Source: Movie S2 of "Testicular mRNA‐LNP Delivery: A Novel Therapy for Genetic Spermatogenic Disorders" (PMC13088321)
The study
The authors screen lipid nanoparticles (LNPs) for delivering mRNA to spermatocytes in the mouse testis. They inject LNPs carrying mRNA into the rete testis of infertile mutant males whose germ cells arrest in meiosis, then examine germ cells, tissues and fertility.

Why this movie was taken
It appears to belong to the cytological examination of material from the caput epididymis of an Msh5 D486Y/D486Y male, collected 28 days after injection of LNP3 carrying Msh5 mRNA plus EGFP mRNA. This match is inferred from the text, as the file has no descriptive caption and the frames have no labels. The view is a single panel of transmitted light, with no evident fluorescent marker; the brownish colour is the background illumination. Frame interval, playback speed and scale are not given, and there is no scale bar or clock.

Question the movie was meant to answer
Are there spermatozoa in this sample, and what movement, if any, do they show?

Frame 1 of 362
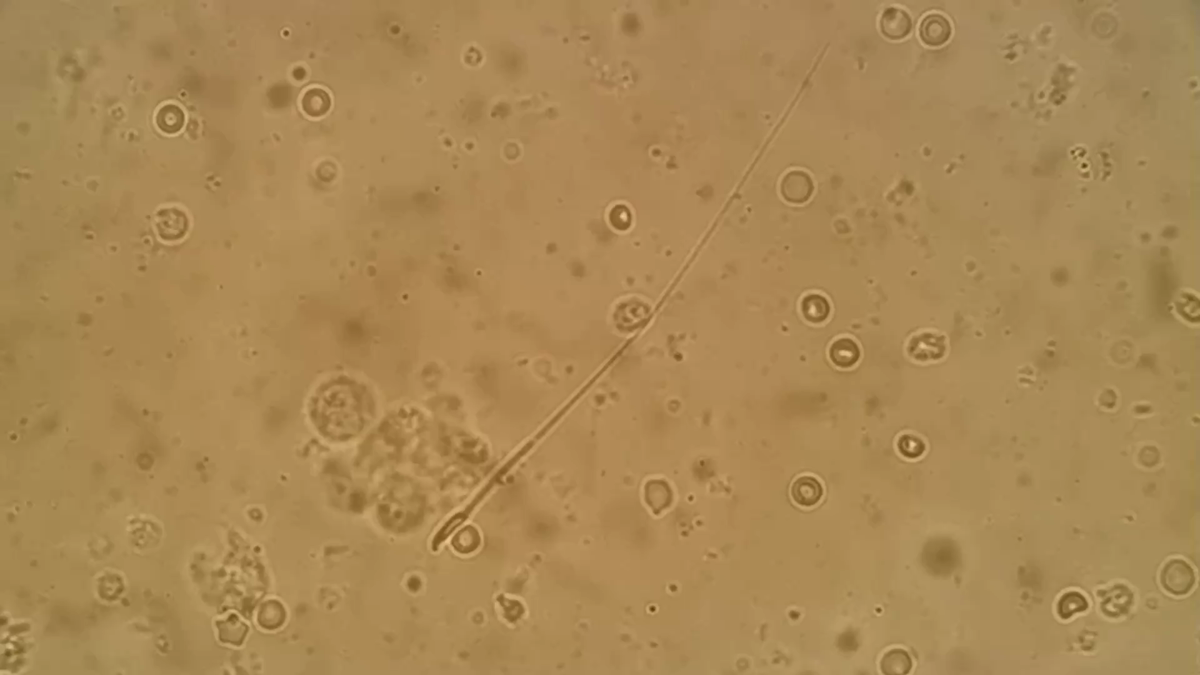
At least one spermatozoon is present in this sample. It has a narrow, dark head resting beside a clump of granular cells, and a single long flagellum, thicker near the head where the mitochondria-wrapped midpiece should lie and tapering to a fine end piece. In normal males, dynein motors slide the axoneme's microtubule doublets to bend the flagellum, fuelled by ATP from midpiece mitochondria and from glycolysis along the principal piece. Mouse sperm usually leave the testis nearly immotile and gain progressive motility during epididymal transit, so caput sperm often swim weakly.

MSH5 works with MSH4 to stabilise recombination intermediates so that homologues can synapse and cross over. Without that function, spermatocytes arrest in meiotic prophase and make no sperm. If this is the treated Msh5 mutant, the cell probably descends from a spermatocyte that transient mRNA carried through meiosis; 28 days roughly allows for the remaining development and exit to the epididymis. The frame itself cannot establish that origin.

Around it, small smooth or crenated discs are probably red blood cells, and the larger granular cells may be shed germ cells, epithelial cells or leukocytes. The flagellum is almost straight, with no obvious bend, but one frame cannot tell a resting tail from a beating one. The movie now tests whether it moves.

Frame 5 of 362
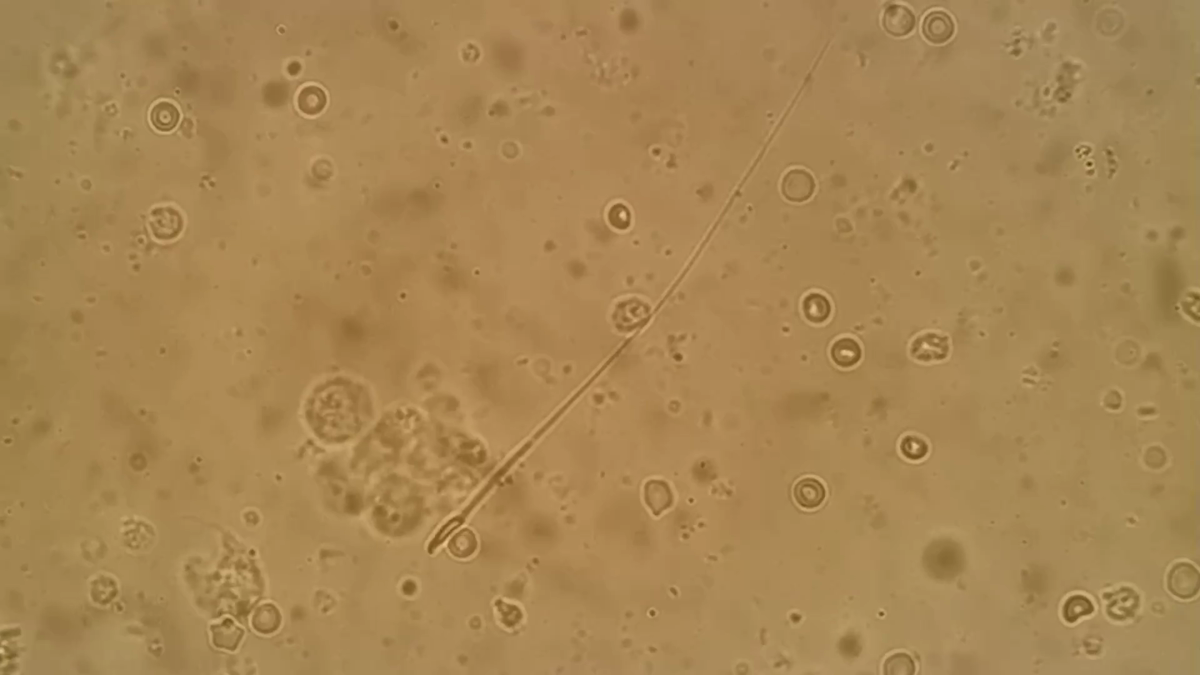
The spermatozoon produced no detectable beat over these few frames. Its head keeps the same place beside the granular clump and the neighbouring disc, and its flagellum keeps the same gently curved, nearly straight line past the cell it crosses partway along. All the cells spread slightly outward together, which fits a small enlargement of the view rather than swimming or flow.

A flagellum bends when dyneins on one side of the axoneme slide the doublets more than those on the other, and the bend then travels toward the tip. No such travelling bend appears, so the dyneins are either not driving enough sliding or are between slow beats. At ordinary video rates this interval would be a fraction of a second, enough to expose a vigorous beat but not a slow or intermittent one. Epididymal immaturity, low ATP or cell death could each explain the quiet tail, and these frames cannot separate them.

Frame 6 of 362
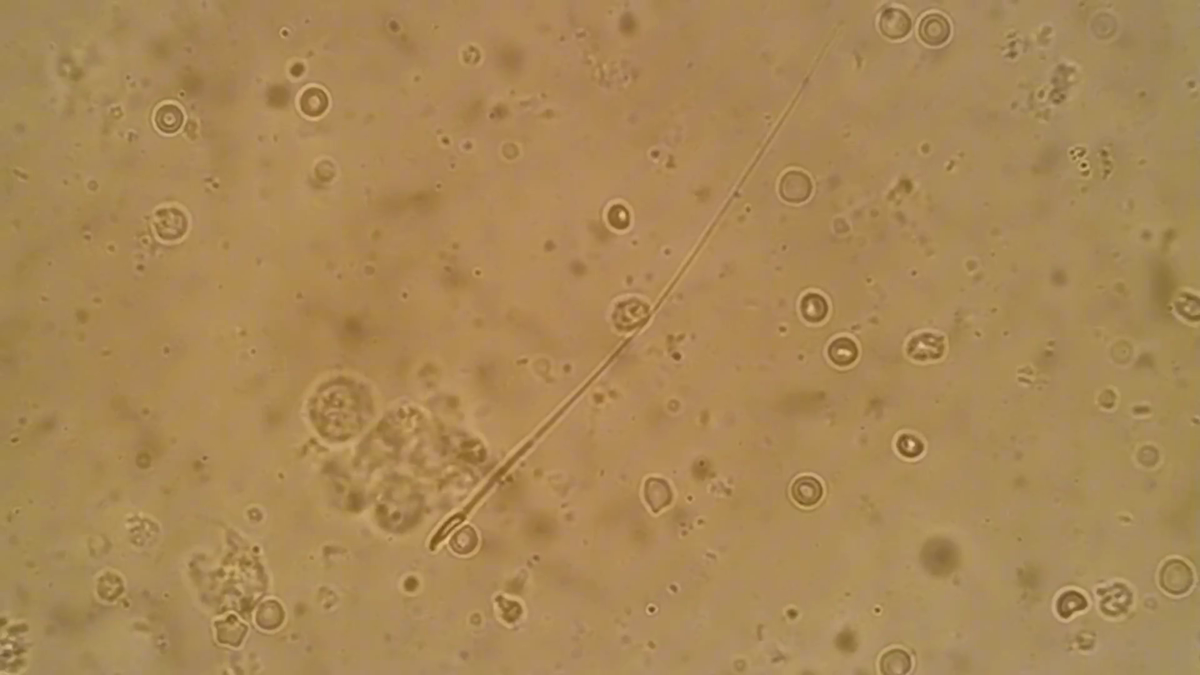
The spermatozoon still shows no clear beat: its head stays beside the same disc and granular clump, and the midpiece and most of the principal piece keep their line past the cell they cross. Cells on all sides shift slightly inward together, reversing the earlier spread, so this is a small change in the view's scale rather than flow or swimming.

The faint end piece may lean a little toward the nearby pair of discs, against that inward shift. It is too thin and the change too small to call a bend, but it is worth following. The end piece has no outer dense fibres or fibrous sheath, so it is the most flexible part of the tail, and fluid jostling or a weak dynein-driven bend could each move it. An active beat should recur and travel along the tail, and one frame step cannot show that.

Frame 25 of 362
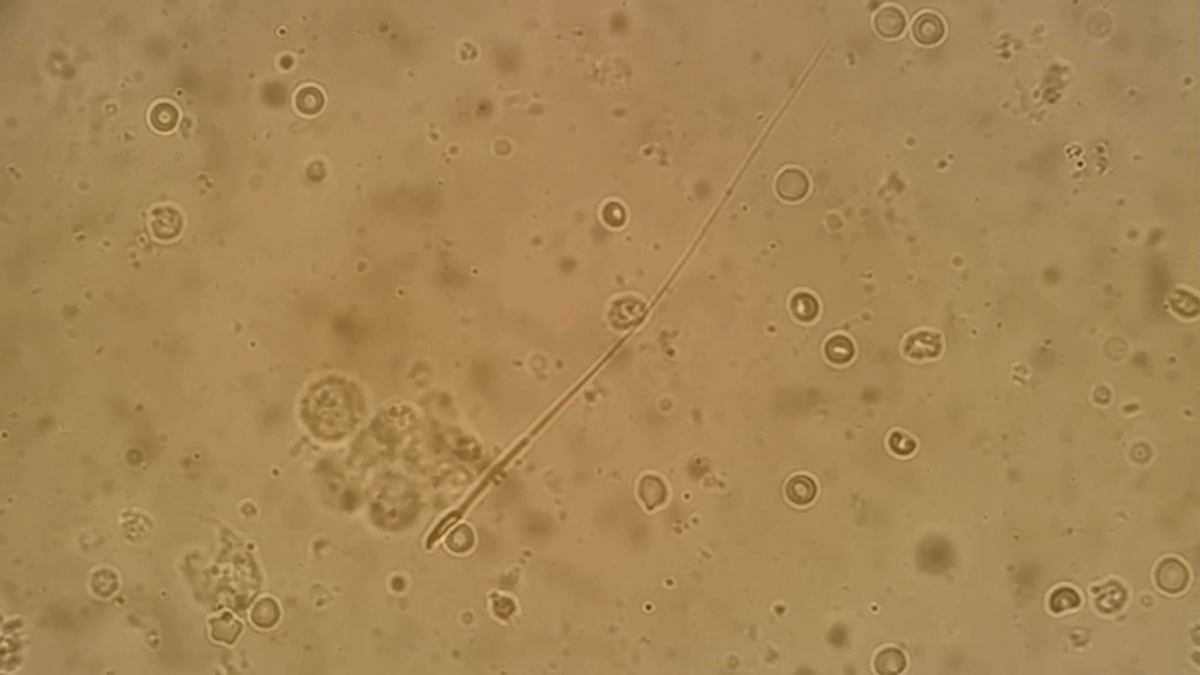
The spermatozoon now gives its first sign of probable motility, a weak, slow rocking without forward progress. Its head turns from a profile with a pale centre to a narrow, dark one and back, while the disc beside it keeps its appearance, so the head itself probably tilted rather than the focus changing. Over the same interval the flagellum bows slightly more beyond the cell it crosses, then relaxes to a straighter line. This weakens the earlier impression of a fully quiet tail.

A flat mouse sperm head attached to a bending tail will roll if the bend leaves one plane, so low-amplitude dynein-driven sliding could produce both changes. Fluid jostling remains possible, but the neighbours share only a slight drift and do not rock with it. The head stays beside the same disc, so any force is too weak for swimming, or the cell is held by the glass or its neighbours. One excursion cannot establish a rhythm.

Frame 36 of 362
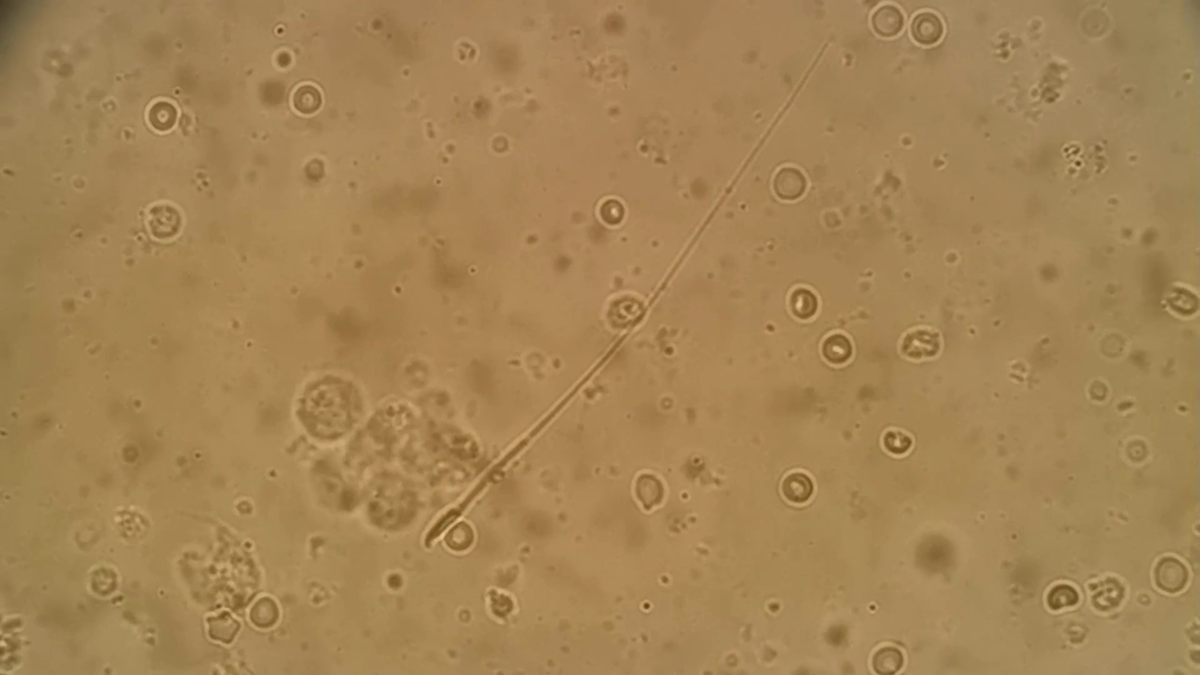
The spermatozoon rests its head while its tail relaxes slightly. The head keeps an open, pale-centred profile throughout, beside the same ring-like disc, so there is no second roll here. The tail beyond the crossed cell flattens by less than a tenth of a red-cell width, and the fine tip swings a little away from the clump's side. The tail was more bowed there during the earlier roll, so this continued flattening fits elastic recoil of the outer dense fibres and fibrous sheath, with no need for new dynein sliding.

The tail holds its line at the crossed cell, which therefore looks like a pivot. That cell and the sperm head keep station with other cells far away in the field, which suggests that they are all stuck to the glass or settled on it. Several looser discs on the tail's far side creep slightly toward the clump's side, so there is faint fluid drift around the sperm. It runs against the swing of the tip, so it does not simply explain it, but the movement is too small to assign a cause.

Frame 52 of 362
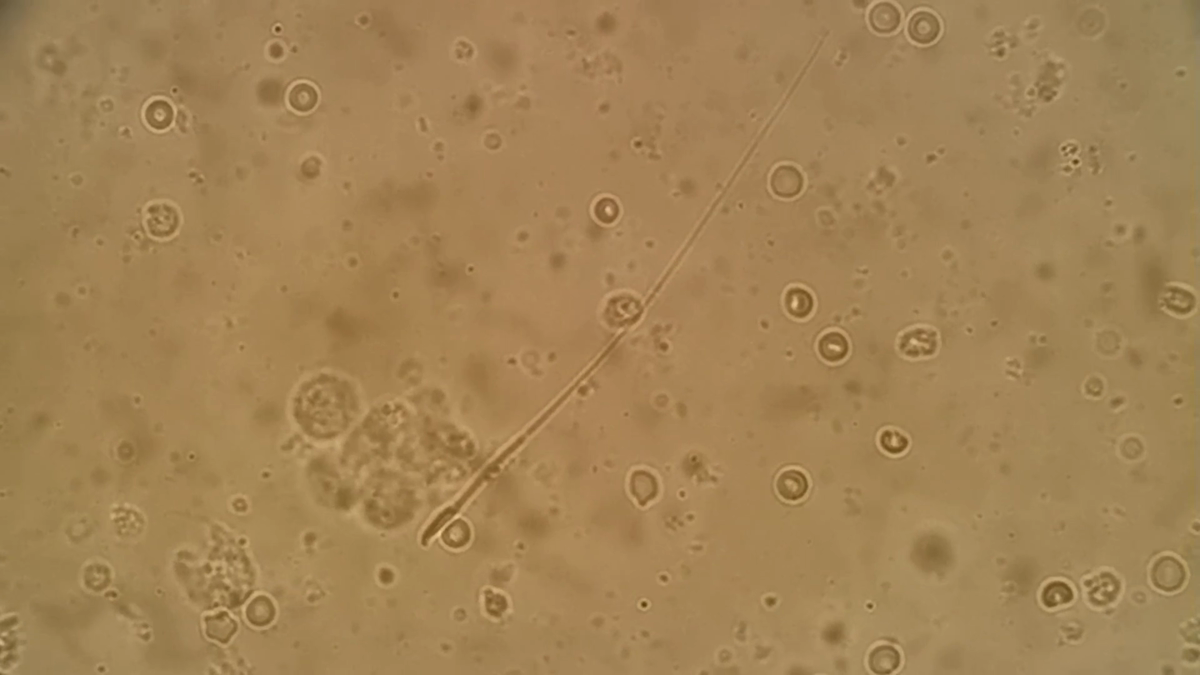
The spermatozoon flexes its tail in small, repeated movements, pivoting at the crossed cell. Just beyond that cell the flagellum bows and flattens several times by up to about a fifth of a red-cell width. The head stays open and pale-centred, dimming only slightly when the tail is most bowed, so there is no full roll. The round cells show no such back-and-forth movement, so it belongs to the sperm.

The thick proximal tail, which the outer dense fibres stiffen, keeps nearly the same curve. A small particle beside it comes closer because it drifts in with the loose discs on that side, not because the tail reaches toward it. Weak dynein sliding could make the distal flickers, since the slender distal tail bends most easily, but thermal or fluid jostling could also move it. The head does not leave its disc, so any motility is non-progressive.

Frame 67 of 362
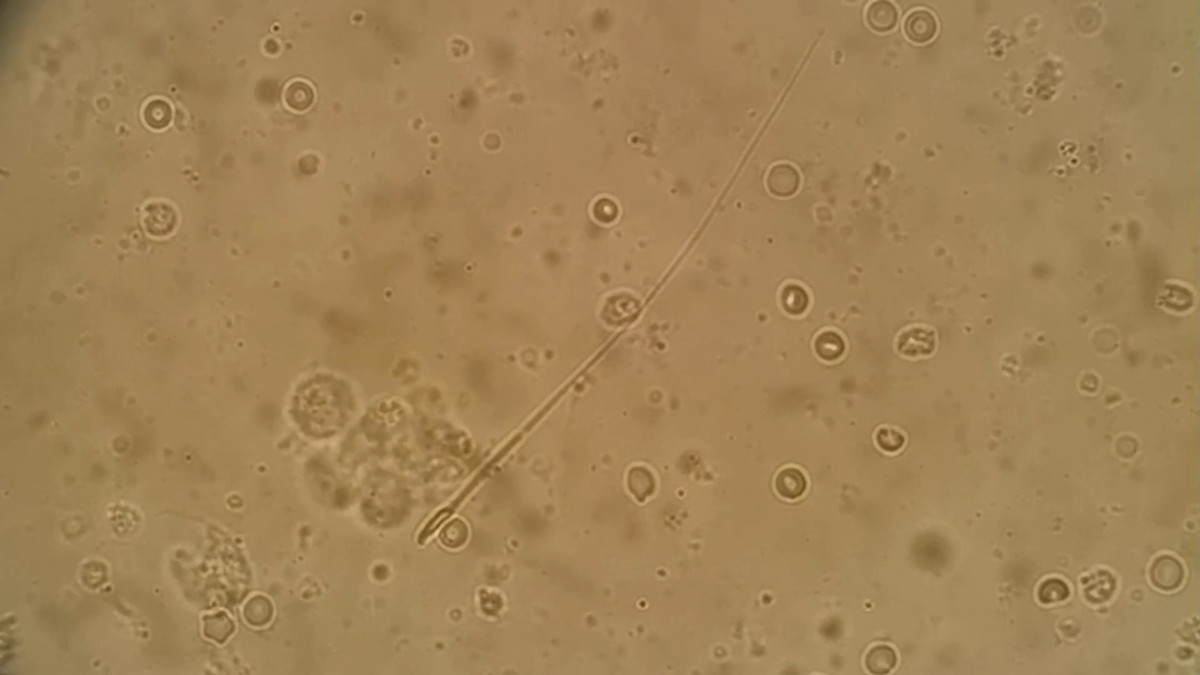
The spermatozoon rocks its head and bows its tail together, in small repeated movements. The head's pale centre narrows partly, reopens, narrows again and reopens. Each narrowing comes with a deeper bow just past the crossed cell, and each reopening with a flatter tail. The touching disc keeps the same ring-like look, so focus does not explain it. This coupling makes the head turns and tail flexes two views of one movement: a bend leaving one plane would roll the flat head attached to it.

Dyneins pulling weakly on one side of the axoneme, with the stiff outer dense fibres springing the tail back, would do this, and would mean that the axoneme retains some ATP and working motors. A passive tail jostled while pinned at the crossed cell could also twist its head. The excursions stay below a quarter of a red-cell width and the head does not leave its disc, so there is no progression. A small particle drifting in from the far side now lies against the tail.

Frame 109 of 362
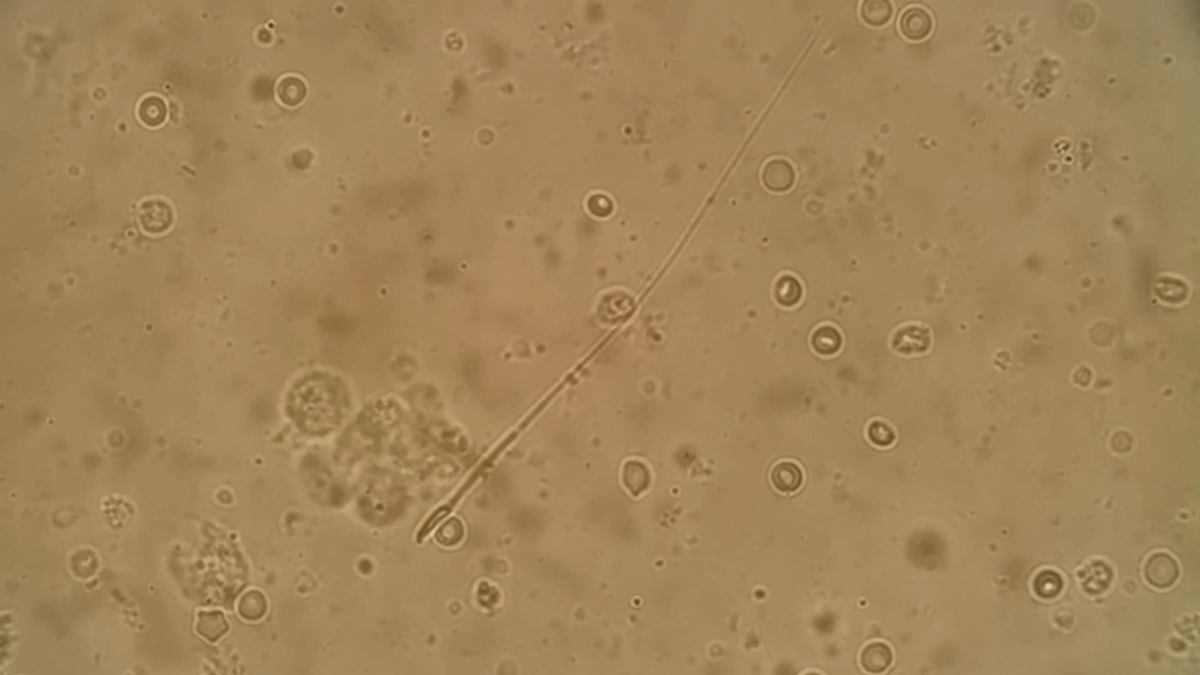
The spermatozoon makes a second clear twitch, rolling its head and bending its tail, then recovering. Partway through the interval the head loses its pale centre and becomes narrow and dark for several frames. At the same time the tail bows about a quarter of a red-cell width further from the clump's side just past the crossed cell, while the stretch before that cell and the fine tip move the opposite way. Both head and tail have recovered by the end, with smaller flexes in between. Loose cells hardly move during the twitch, so a gust of fluid does not explain it, and weak dynein-driven sliding becomes more likely. The parts bend almost together around the crossed cell, more like a pinned rod rocking than a swimming wave.

Small particles now overlie the proximal tail because they drift onto it from the far side.

The thick proximal segment steps down to a thinner tail about a sixth of the way along, as expected at the annulus, where the mitochondrial sheath ends. That supports a well-formed flagellum, but does not show that its mitochondria make ATP. The head stays beside its disc, so motility is non-progressive at best.

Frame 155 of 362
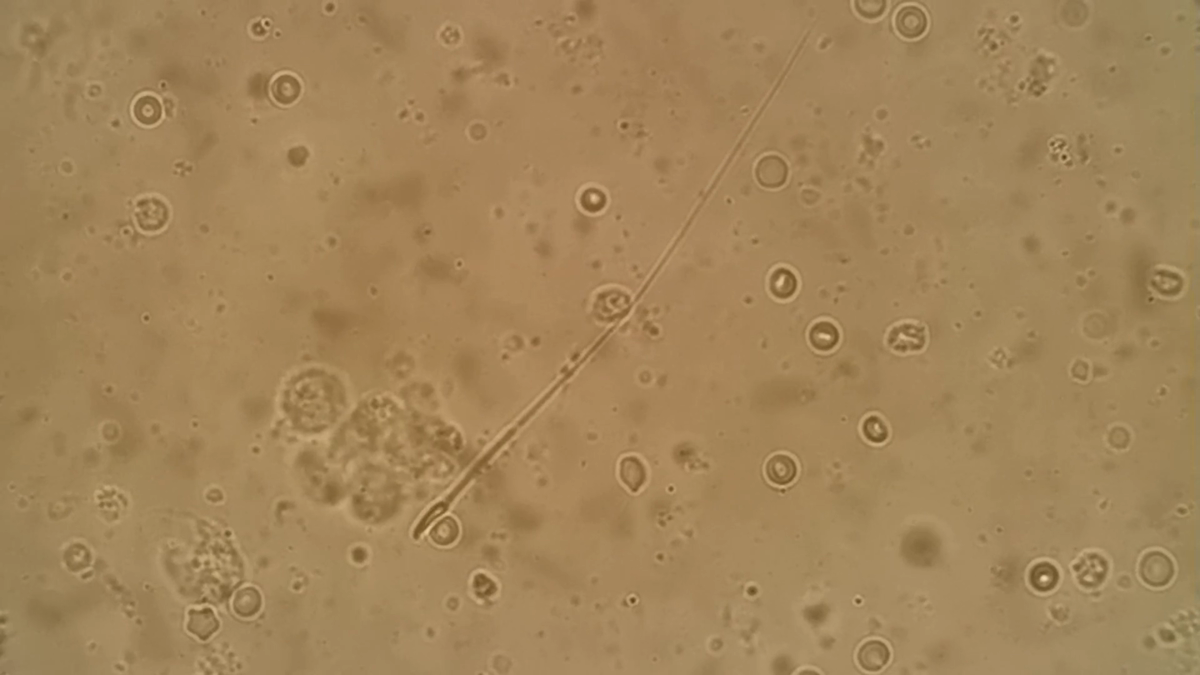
The spermatozoon twitches twice in quick succession, without moving forward. Each time the head turns from a pale-centred to a narrow, dark profile for about seven or eight frames and then reopens, beside a disc that stays ring-like. The tail bends with it in the same pattern as before: outward from the clump's side just past the crossed cell, the other way before it and at the fine tip. The crossed cell itself stays put, so it probably pins the tail.

Rolls that keep returning with the same tail shape, while loose cells hardly move, favour weak dynein activity in the sperm itself over chance nudges. The twitches are irregular, however, and their amplitude is only about a fifth of a red-cell width. A pinned tail can be rocked passively in its easiest bending shape, so active motors remain probable, not proven.

Over the whole interval the loose discs on the far side creep toward the tail, while the head keeps station with cells that seem fixed to the glass. Weak or absent swimming would not mean a failed rescue, because normal mouse caput sperm are immotile when released, with their motility machinery assembled but held inhibited (PMC8549708).

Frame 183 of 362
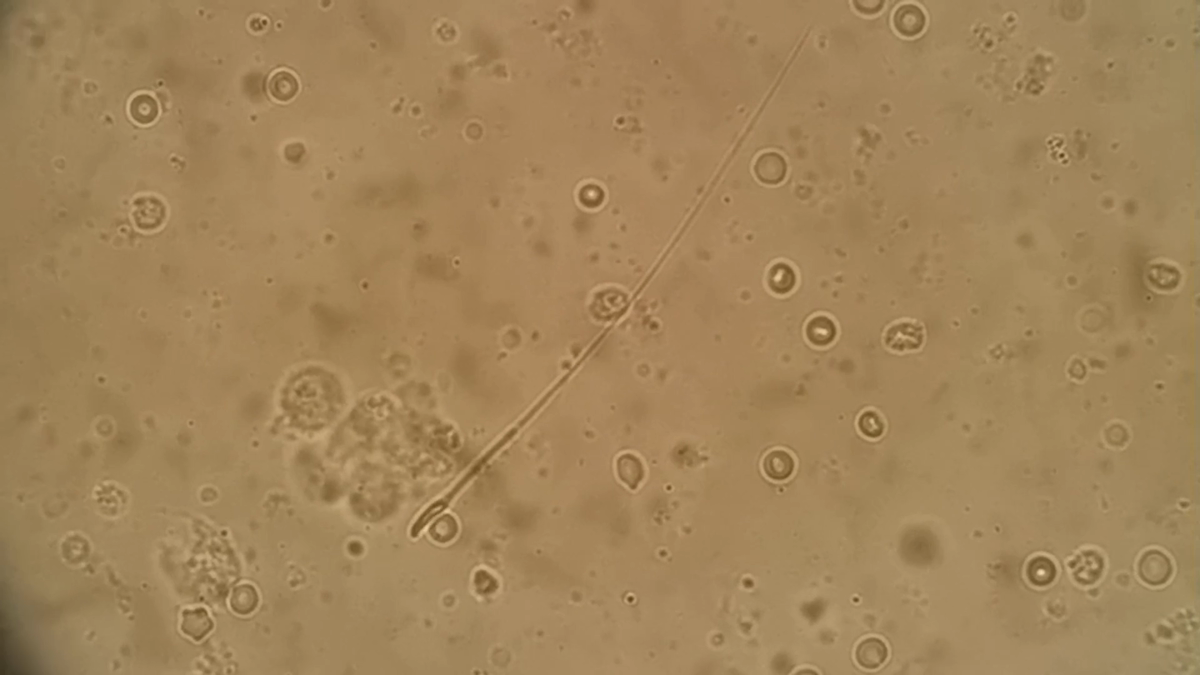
The spermatozoon goes quiet for much of this interval. Its head stays wide open and pale-centred, and the tail beyond the crossed cell lies flatter than before, with fewer of its usual flexes. A partial narrowing of the head near the start and another close to the end, each with a slightly deeper bow, show that the small coupled movement has not stopped altogether.

An open head with a flat tail is the opposite end of the movement seen in the twitches, so it probably marks the tail's less bent state. Pauses like this fit dyneins that engage only now and then, as low ATP or immature signalling would allow, but a passively rocked tail would also pause.

The loose discs on the far side keep creeping past, at about the same pace as during the twitches. Steady drift of this kind therefore does not set when the sperm moves. The head remains beside its disc, so there is no progression.

